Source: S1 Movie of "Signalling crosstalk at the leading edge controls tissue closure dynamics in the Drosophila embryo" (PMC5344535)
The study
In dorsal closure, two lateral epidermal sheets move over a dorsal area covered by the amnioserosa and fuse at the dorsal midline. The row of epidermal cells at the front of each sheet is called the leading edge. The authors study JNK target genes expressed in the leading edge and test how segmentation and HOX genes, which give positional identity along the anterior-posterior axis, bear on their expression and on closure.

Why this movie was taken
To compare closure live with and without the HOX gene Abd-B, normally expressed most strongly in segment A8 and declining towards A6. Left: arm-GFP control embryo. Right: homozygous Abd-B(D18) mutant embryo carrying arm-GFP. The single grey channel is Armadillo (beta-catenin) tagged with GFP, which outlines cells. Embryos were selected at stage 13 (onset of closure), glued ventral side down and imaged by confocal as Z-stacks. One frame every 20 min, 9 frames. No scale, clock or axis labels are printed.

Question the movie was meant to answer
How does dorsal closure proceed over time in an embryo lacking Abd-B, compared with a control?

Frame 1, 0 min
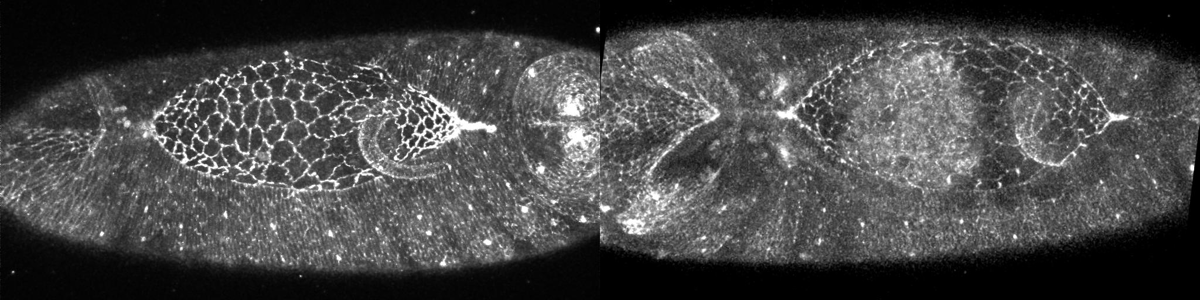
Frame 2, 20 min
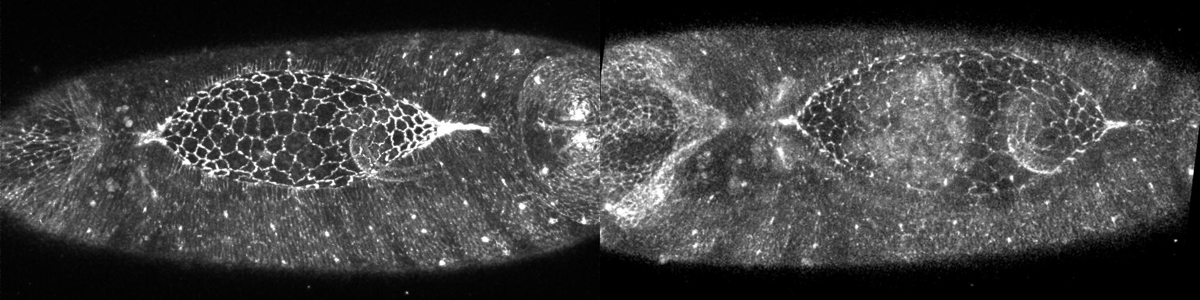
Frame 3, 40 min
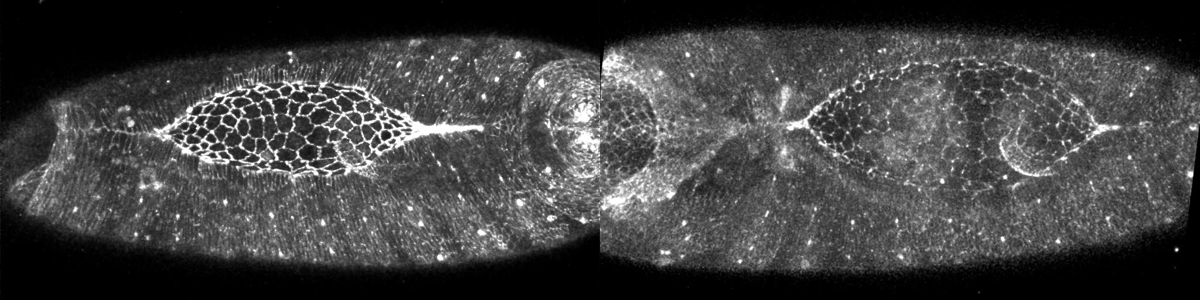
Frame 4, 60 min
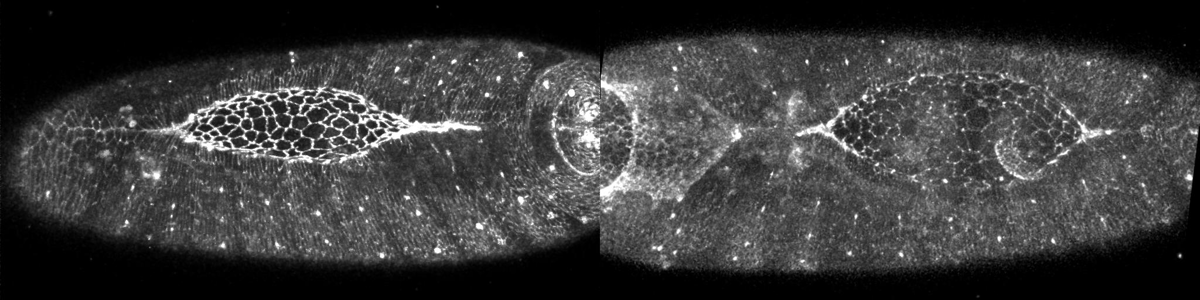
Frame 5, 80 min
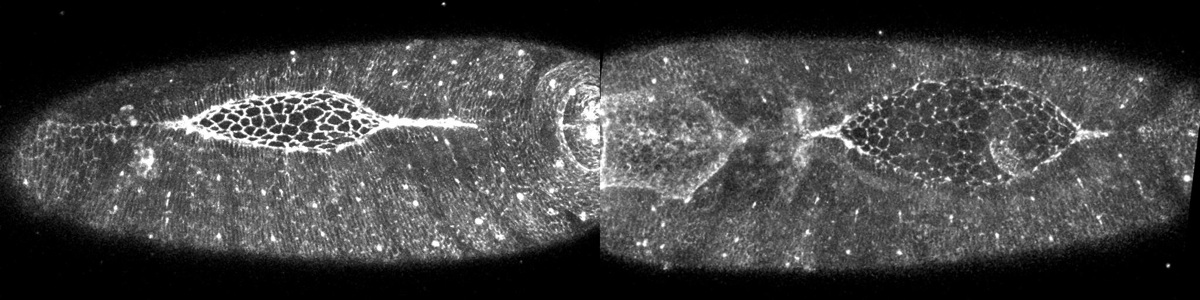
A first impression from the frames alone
Mutant canthi advance without leaving a persistent Armadillo-rich seam. Seen: in the control, the outer ends of the bright seams stay nearly in place while the canthi move inward, so the seams lengthen greatly. In the mutant, both canthi also move inward, but each bright seam stays a short stub that travels with its canthus, with only a faint line behind it. Established: zipping lays down new seam between matched leading edges. Inference: mutant canthi may be carried inward by whole-tissue displacement or amnioserosa pull with little true zipping, or new seam may lose its Armadillo enrichment unusually fast. The notes call the seam short but do not separate translation from zipping.

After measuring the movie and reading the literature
Mutant's short rear seam reflects slow zipping
In the one fly embryo filmed without Abd-B, the bright seam behind the rear closing corner stays short because that corner zips several times more slowly than in the one control, while nearby skin drifts toward the hole; there is no sign that the seam fades unusually fast.

What cannot be tested comes first: there is one control and one mutant embryo, no Z slices and no amnioserosa marker, and joining cell pairs cannot be resolved. Cause and generality are therefore open.

In dorsal closure two epidermal sheets zip together from each corner (canthus) of the hole. The first reader saw long bright seams in the control and short travelling stubs at both ends of the Abd-B mutant. For the posterior end this holds. The mutant stub stays about 16-32 px while its canthus advances 47 px; the control seam grows from about 34 to 91 px in 80 min. The embryos can be compared at equal hole length (312-315 falling to 195 px: 80 min in the control, 160 min in the mutant). Posterior seams are then 91 and 16 px, but the anterior control seam is only 27-31 px, no longer than the mutant's. So the 'both ends' claim fails at that match. The control outer end also recedes after 80-100 min.

I tracked epidermal puncta flanking the posterior seam. In the mutant 13 of 13 move toward the hole. In the control at the matched phase 10 of 21 do, with median zero, and 19 of 21 move away by 160 min. The canthus still gains on the tissue at every landmark: 10-38 px in 160 min in the mutant, 59-98 px in 80 min in the control. Zipping relative to flank tissue is thus about six to nine times slower in this mutant. A static spot on the mutant midline disagrees: measured from it, almost no travel is translation and the deficit is about 3.5-fold. The slowing survives either reference; the translation share (0 to 79%) does not.

Control seam loses its brightness 71-118 min after the canthus passes (70-137 min across thresholds). In the mutant, 7 of 13 landmarks give 106-140 min and five show no loss, but one gives 37-112 min, and most estimates rest on one or two late frames. Unusually fast Armadillo loss is therefore disfavoured, not excluded. Late control seams contain cell outlines between two rails, so buried amnioserosa may form part of the seam; this is untested.

The source paper already shows stills of this movie, slower posterior closure and a shorter posterior zipping zone in larger samples, and attributes the phenotype to zipping. The passages read do not separate zipping from tissue carriage or estimate seam persistence. What remains is a one-pair clarification of a published defect.

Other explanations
1. Mostly translation, little zipping (first reader's first inference): about 15% as the dominant account; partial translation is likely. For: 13 of 13 mutant flank landmarks move toward the hole, and most attribute over half of the 47 px to it. Against: the canthus gains on every one (13 of 13), and the static midline spot implies almost none.
2. Unusually fast seam Armadillo loss: about 5%. For: faint line behind the stub; 1 of 13 landmarks. Against: 12 of 13 give 106 min or more, or no loss, versus 71-118 min in control. The mutant estimate rests on one or two late frames.
3. The bright seam is largely buried or peripheral amnioserosa seen through the projection, shortening and sliding with the canthus: about 50% as a contributor, compatible with the main account. For: late control seams are two rails with cell outlines between; peripheral amnioserosa tucks under epidermis and a deeper projection obscures seam formation (PMC7642946); published seam remodelling takes about 15 min (PMC6469929). Against: no Z slices, so untested.
4. Stage difference: contributes. The match by hole length keeps the posterior difference but removes the anterior one; the mutant hole at 160 min still looks taller than the control's at 80 min. The paper's stage-binned speeds keep a difference.
5. Drift, splice or display artefact: about 3%; opposite canthi converge, so rigid drift cannot produce it.

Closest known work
Nearest: PMC5344535 (source; passages and figures opened): same mutant and movie; slow posterior closure and shorter posterior zipping zone. Left as new: tissue-frame separation of zipping from translation and the seam-lifetime estimate, in one embryo pair.
PMC6469929 (passages opened): wild-type seam obliterated about 15 min after fusion, with a small ECad decrease; no Hox mutants in the passages read.
PMC7642946 (passages opened): seamed then seamless epithelium; asymmetric zipping linked to local amnioserosa ingression; no Abd-B analysis seen.
PMC5339884 (passages opened): shot mutants have defective zippering with normal dorsal-ward displacement; different gene.
PMC5851697 (passages opened): general background on seaming.
The Abd-B search returned only the source as a direct match.

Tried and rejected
The two-landmark posterior analysis was replaced by all accepted flank tracks; this raised the rate ratio from about 6 to about 9 and widened the translation share. Dense-flow medians were dropped: mixed structures, wide IQRs; they gave smaller motion than the puncta (mutant posterior -1.5 px per step in the two steps printed). Anterior tissue-frame analysis is unresolved: the control has only two full-length static spots (+6-7 px) and mutant candidates disagree in sign. Tracks on the seam itself were not used as landmarks. Fast seam loss is disfavoured, not excluded. The claim that both mutant ends are short was rejected for the anterior end at matched hole length.

